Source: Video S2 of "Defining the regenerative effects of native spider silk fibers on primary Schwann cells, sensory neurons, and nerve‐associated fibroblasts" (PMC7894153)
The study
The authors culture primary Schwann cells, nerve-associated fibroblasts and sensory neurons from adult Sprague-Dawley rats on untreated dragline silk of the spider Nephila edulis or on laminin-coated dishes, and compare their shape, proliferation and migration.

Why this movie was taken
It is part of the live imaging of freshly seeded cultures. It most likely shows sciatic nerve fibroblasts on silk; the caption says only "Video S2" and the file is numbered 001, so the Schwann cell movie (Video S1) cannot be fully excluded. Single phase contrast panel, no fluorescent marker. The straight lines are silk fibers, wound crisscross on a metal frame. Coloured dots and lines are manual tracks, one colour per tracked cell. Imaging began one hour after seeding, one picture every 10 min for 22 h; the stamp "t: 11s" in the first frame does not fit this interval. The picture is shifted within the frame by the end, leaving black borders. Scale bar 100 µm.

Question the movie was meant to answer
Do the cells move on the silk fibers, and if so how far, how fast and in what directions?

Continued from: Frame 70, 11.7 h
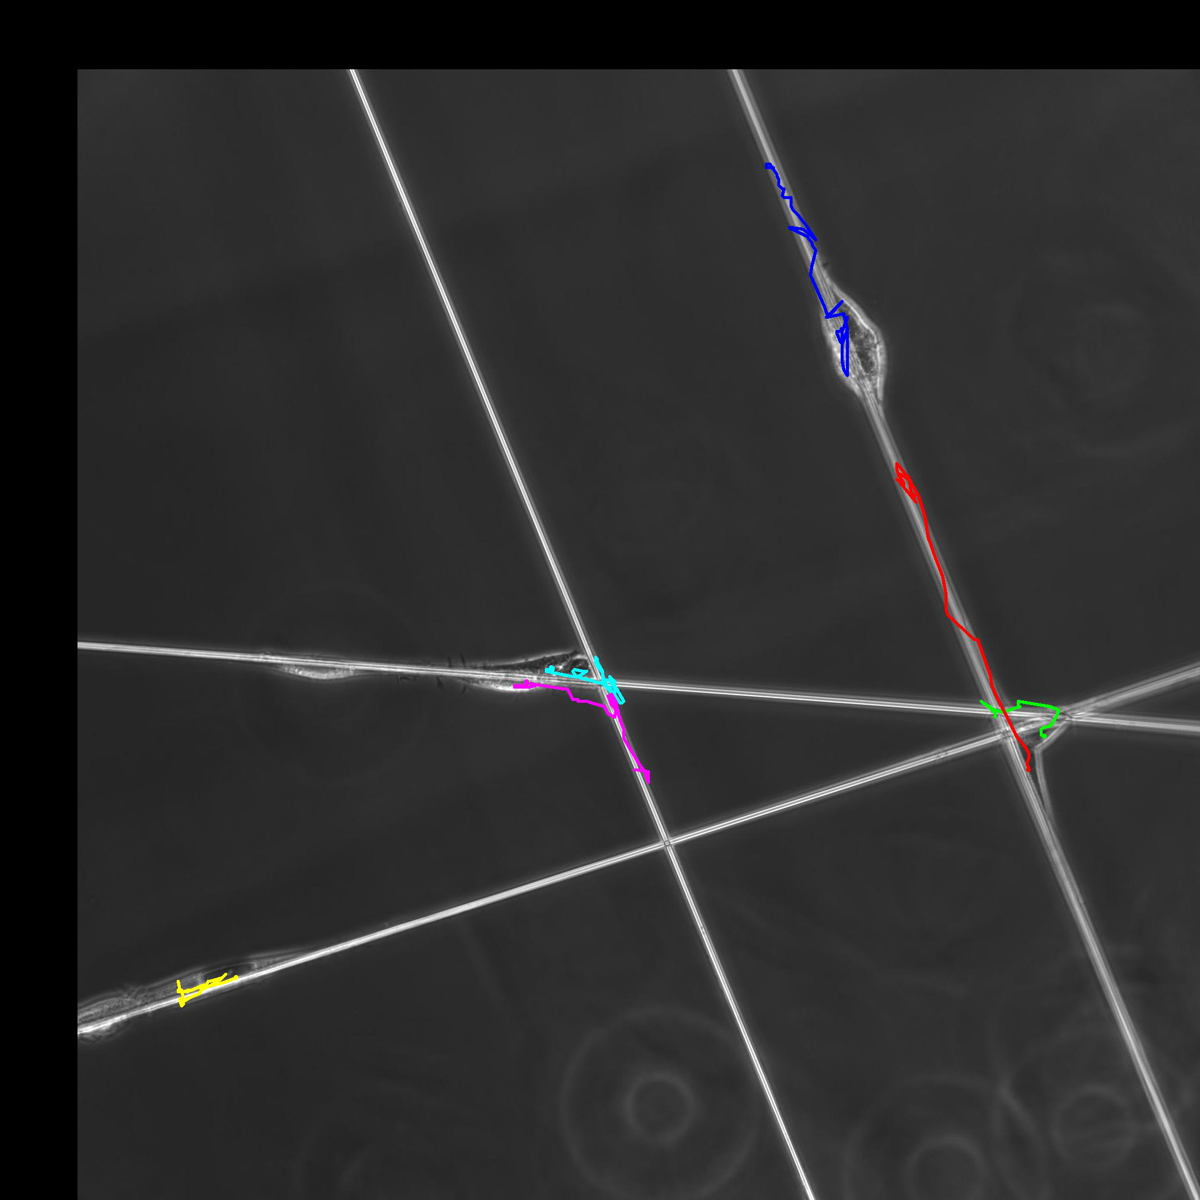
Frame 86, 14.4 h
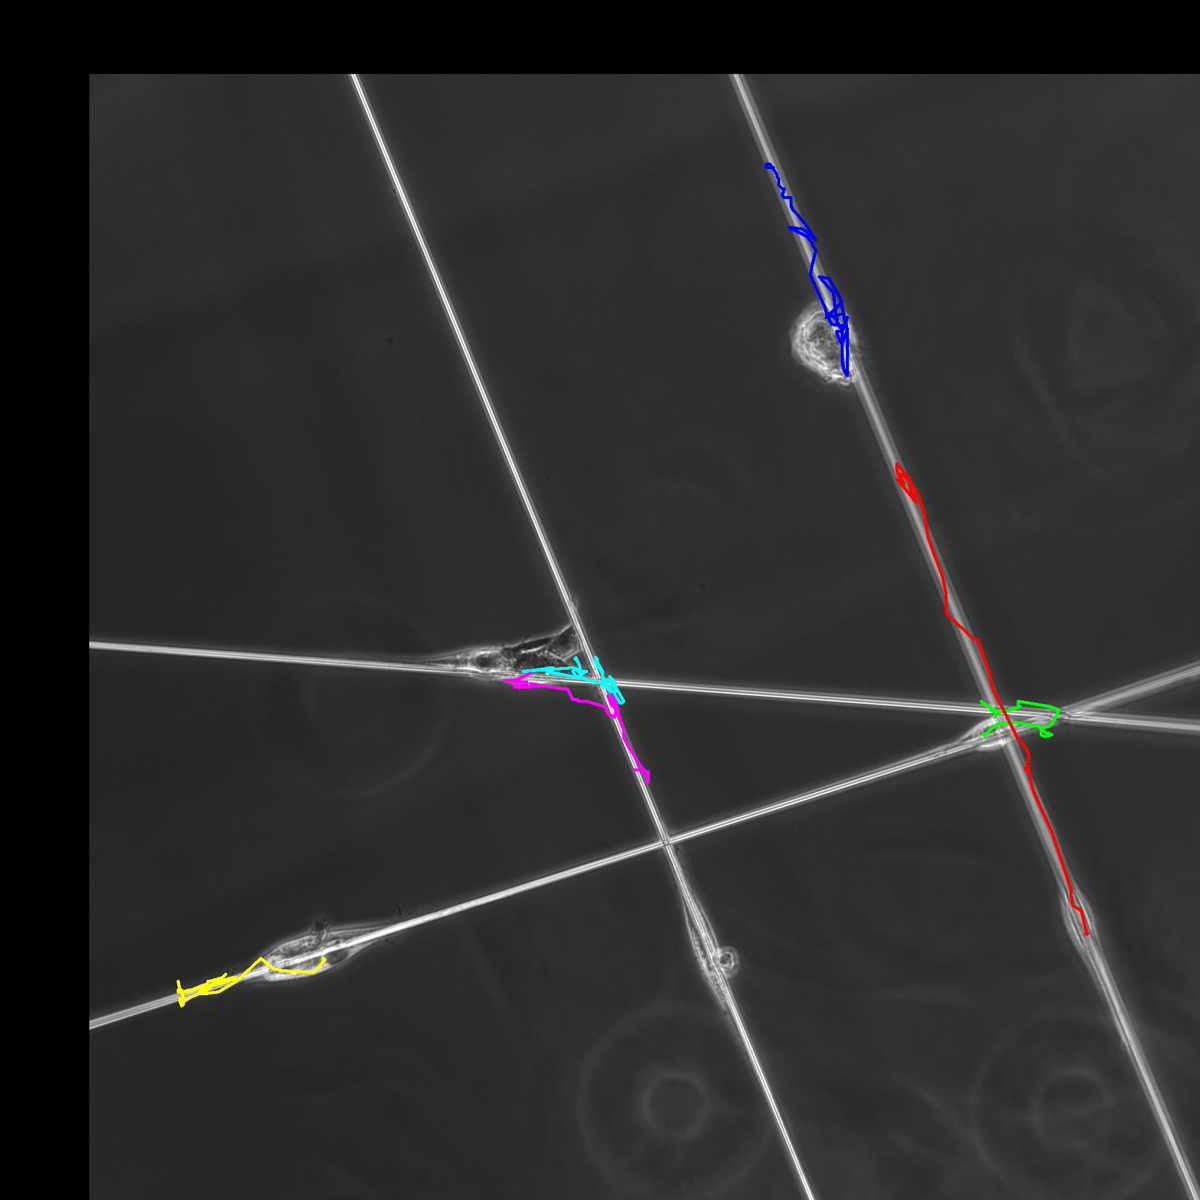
Cells now divide between clustering and breaking free. The former leader, spread between fibers at the right crossing with a long process down the thick strand, detaches after 13.0 h and moves roughly 50 µm by 13.5 h, then creeps another 20 µm. That burst suggests tension stored in the stretched cell, released when its rear adhesions gave way. Afterwards its crossing-mate shifts about 25 µm back across the strand, perhaps because contact or traction from the leader is gone.

Elsewhere contact holds. The pair on the thick strand compacts into a granular ball by 13.0 h and stays round, probably because cell-cell adhesion and contractility exceed grip on the silk; damage is possible. At the left crossing, the untracked cell joins the tracked two. The lower-fiber cell and the entrant shorten together, then from 13.0 h advance about 70 µm as a cluster at around 50 µm/h, so clustering need not stop travel.

A lone entrant crawls about 120 µm along the long fiber at about 60 µm/h, without reversing, with a small rounded body hanging at its rear. It is the fastest sustained crawl so far.

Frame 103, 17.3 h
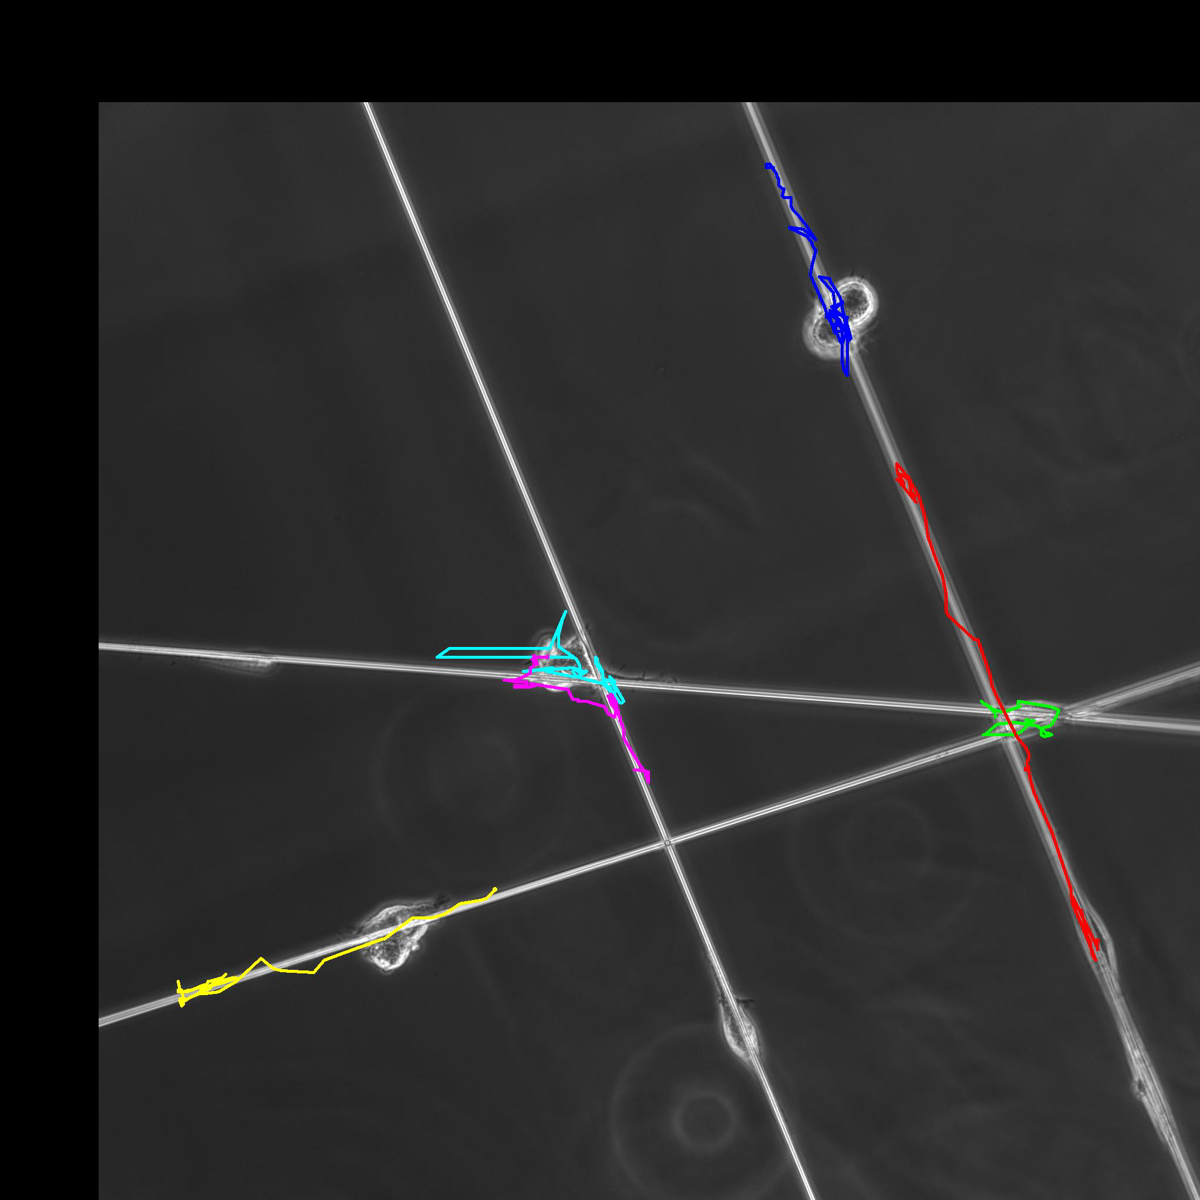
Traction in the stretched cells and clusters now overcomes their grip. The lower-fiber cluster advances another 90 µm behind a long front taper, then stalls from about 16.2 h. Between 17.1 and 17.3 h it loses the taper, rounds up and lies about 50 µm back, far faster than it crawled, as expected if front adhesions failed under actomyosin tension. At the left crossing, the cluster sends an arm up the crossing fiber and withdraws it near 15.1 h; a bulging cell body then moves outward along the side fiber as the cluster stretches, and the cluster snaps into a compact mass. A thin, separate cell or torn fragment remains farther out.

The lone cell on the long fiber, stationary since about 14.5 h, shortens and shifts about 40 µm back toward the edge it probably entered from in the same ten minutes. Three collapses within half an hour could share a cause, such as a mechanical disturbance, but the fibers do not visibly shift and the cells at the right crossing stay spread.

The ball on the thick strand resolves into two smooth, swinging spheres, so its cells had not merged. Farther along, the former leader shuttles in place as an elongated newcomer approaches.

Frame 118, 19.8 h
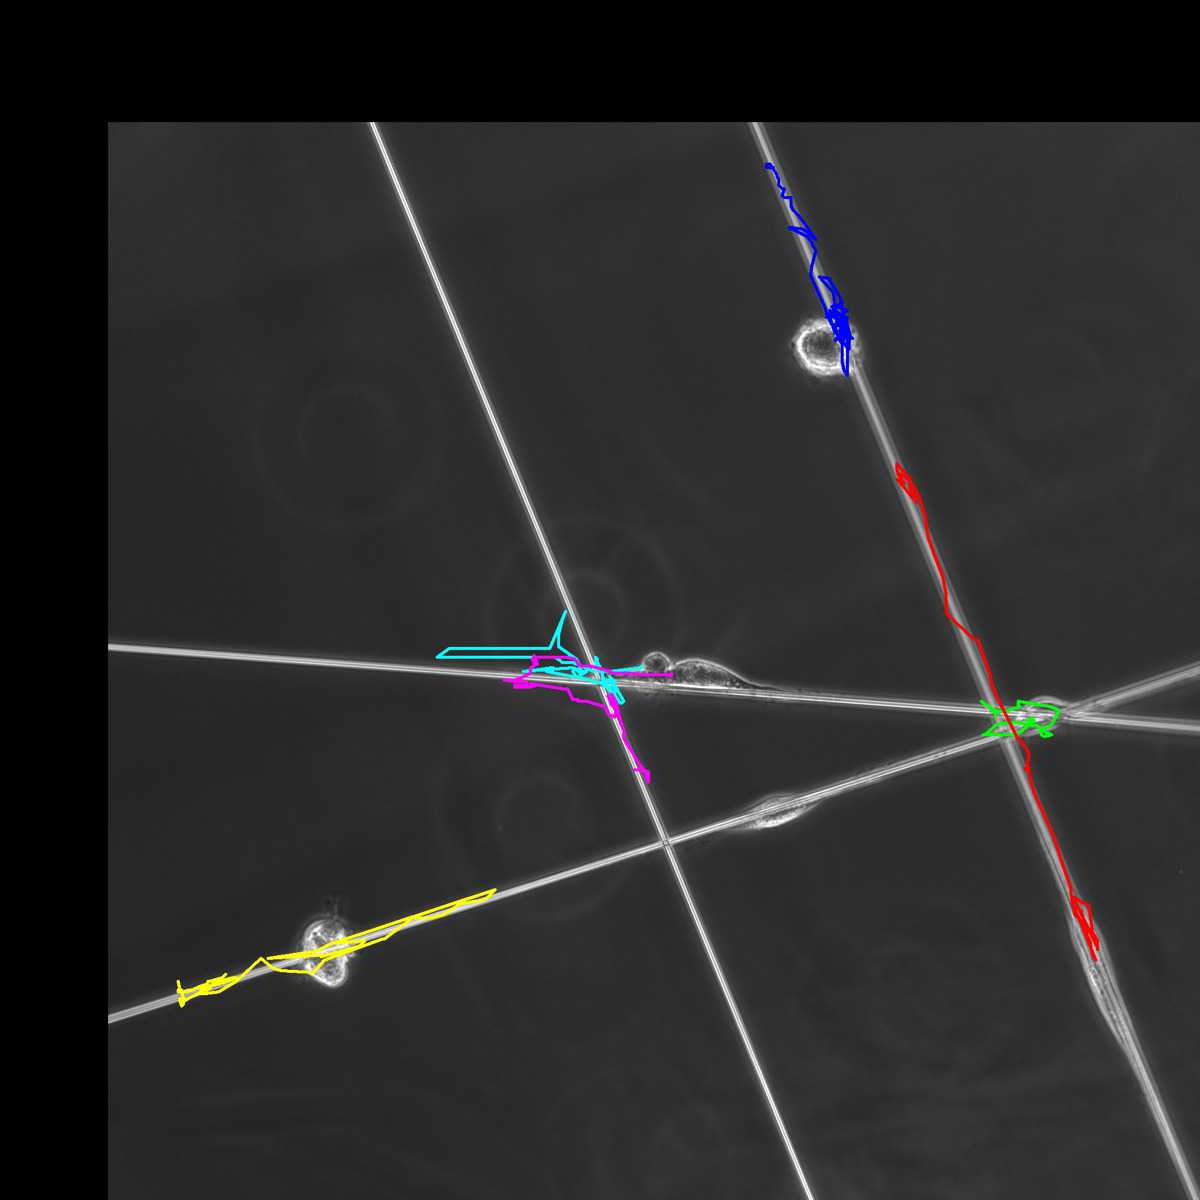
The collapses run on before the cells regrip. The lower-fiber cluster slides back a further 75 µm or so by 18.1 h, nearly cancelling its long run, perhaps reeled in by attachments that held at its rear. Still round and fringed by fine protrusions or retraction fibers, it then regains about 55 µm by 19.3 h and slips back by about 20 µm.

The lone cell springs the other way. It rounds up and moves about 70 µm in twenty minutes from 17.4 h, faster than it crawled, then creeps to the crossing by 18.6 h. In other fibroblasts, adhesion failure after fiber stretching causes similar sudden jumps [PMC6414652]; here the fibers do not visibly bend, so the tension may lie mainly in the cell. At the crossing it spans the corner with a concave, tensioned sheet at 19.3 h and transfers to the crossing fiber as a spindle by 19.8 h, supporting crossings as junctions.

The compact cluster at the left crossing extends a sheet across it from 18.1 h. Its bulk follows and its rear releases after 19.3 h, leaving a spread cell with a rounded cell or lobe behind. A small rounded body, possibly the thin piece farther out, lifts off the silk and disappears. On the thick strand only one sphere is now distinct; its partner may be hidden or detached. The newcomer now overlaps the former leader, without evident repulsion.

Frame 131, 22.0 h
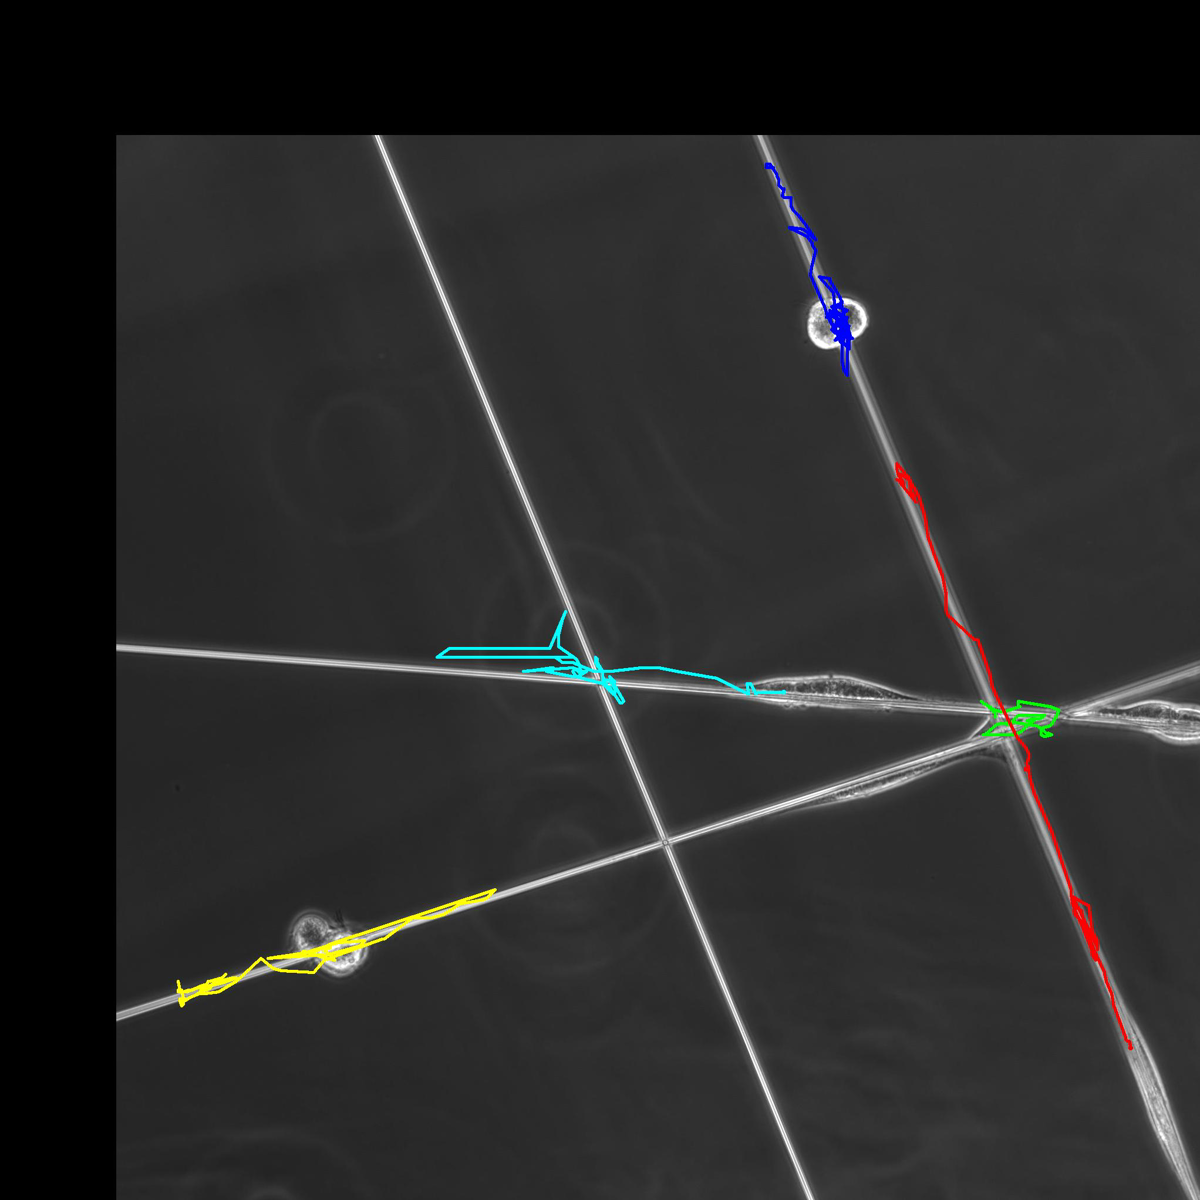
Polarised travel now dominates among the elongated cells, while the rounded ones stay almost stationary. The left-crossing cluster, with both tracked cells still together, moves about 70 µm toward the right crossing, its bulk swinging below the silk at 20.5 h and back before it lengthens into a spindle. The lobe behind is drawn in, so the rear was probably still attached to the mass. The lone cell also advances about 50 µm, and by 22.0 h its front spans a corner of that crossing. Another cell, probably an entrant, approaches from the far side after 21.3 h. Convergence could be chance or guidance along shared fibers; it does not prove attraction.

On the thick strand, the meeting ends in a reversal. The newcomer turns round soon after the two overlapped and heads back the way it came, about 50 µm by 22.0 h, and the former leader resumes its run close behind, so the pair now travels one way. Contact may have repolarised the newcomer; on narrow tracks, collisions can end in reversal, sticking, walking past or chaining [PMC5161303], and this looks most like reversal followed by chaining. The lower-fiber cluster and the swinging sphere cells gain little ground. The latter look two-lobed at 22.0 h, so the hidden partner may have remained.

Overall, silk permits runs of tens of micrometres along its axis, with reversals, recoils and fiber switches limiting net travel.

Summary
The cells, probably sciatic nerve fibroblasts, treat uncoated silk as a narrow track: actin-driven protrusion follows the fiber, adhesions hold the cell, and contractility pulls the body along; these molecular roles are inferred from other work. From 0 to 3 h most cells settle and begin to spread, and the first starts to crawl after its neighbour touches it. From 3 to 6 h their polarity is unstable, so they shuttle. Between 5.9 and 8.8 h one cell runs about 120 µm to a crossing, a cell at the other busy crossing snaps from one fiber to another, and one cell recoils into a ball. From 10 to 14 h cells cluster, and the former leader breaks free of its crossing in a burst. A cluster on the lower fiber then runs about 160 µm, but near 17 h two clusters and a lone cell shorten abruptly, and this cluster slides back most of the way within an hour, as expected if traction exceeds grip. Most then regrip; by 22.0 h elongated cells are travelling, several toward the right crossing, while two round clusters barely move. Net travel therefore depends on how long polarity and adhesion last. No division was visible.

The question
The movie answers partly: the cells clearly move on silk. Travel follows fiber axes in both directions, with reversals and fiber switches at crossings (6.3–7.4 h, 19.0–19.8 h). The thick-strand leader ends roughly 340 µm from its start, averaging 15 µm/h. Sustained runs are faster: about 40–50 µm/h in the leader and the lower-fiber cluster, and about 60 µm/h in the lone cell. Recoils cover 30–50 µm within ten minutes and are probably not crawling. Most other tracked cells end roughly 80–110 µm away; the lower-fiber cell was about 180 µm away at its farthest and ends near 85 µm. The right-crossing cell stays within about 45 µm. These few cells, uncertain identities inside clusters and one missing final track limit precision. Cell type remains unconfirmed, and there is no laminin comparison.

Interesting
Bulging cells travel and swing around the strand. Spreading may not be required, and adhesions may encircle the silk. The movement is clear, the mechanism uncertain. Three-dimensional imaging of labelled adhesions and actin, with still medium as a control for passive swinging, would test it.

Stretched cells repeatedly let go in one step, at 7.4, 7.9, 13.0 and 17.3 h. Other fibroblasts jump when stretched fibers recoil [PMC6414652], but here cell-free stretches of silk keep their place to within about a micrometre, so the tension may lie mainly in the cell. The jumps are clear, their cause is a guess; the near-simultaneous ones at 17 h could also share a disturbance. Blebbistatin and beads on the silk would test it.

Contact has several outcomes: clustering, separation, and in one late meeting reversal of the newcomer followed by joint travel. Cohesion may compete with grip on uncoated silk. I am moderately confident about the associations, not their cause. Cadherin blocking, laminin-coated silk and a viability dye could separate cohesion, weak adhesion and damage.

Crossings act as both anchors and junctions, where concave sheets span corners before two fiber switches. Adhesion to several fibers may hold a cell until one side dominates. The switches are clear, the force balance is a guess. Defined crossing angles, fiber-deflection measurements and laser cutting of one attachment would test whether tension selects the exit.

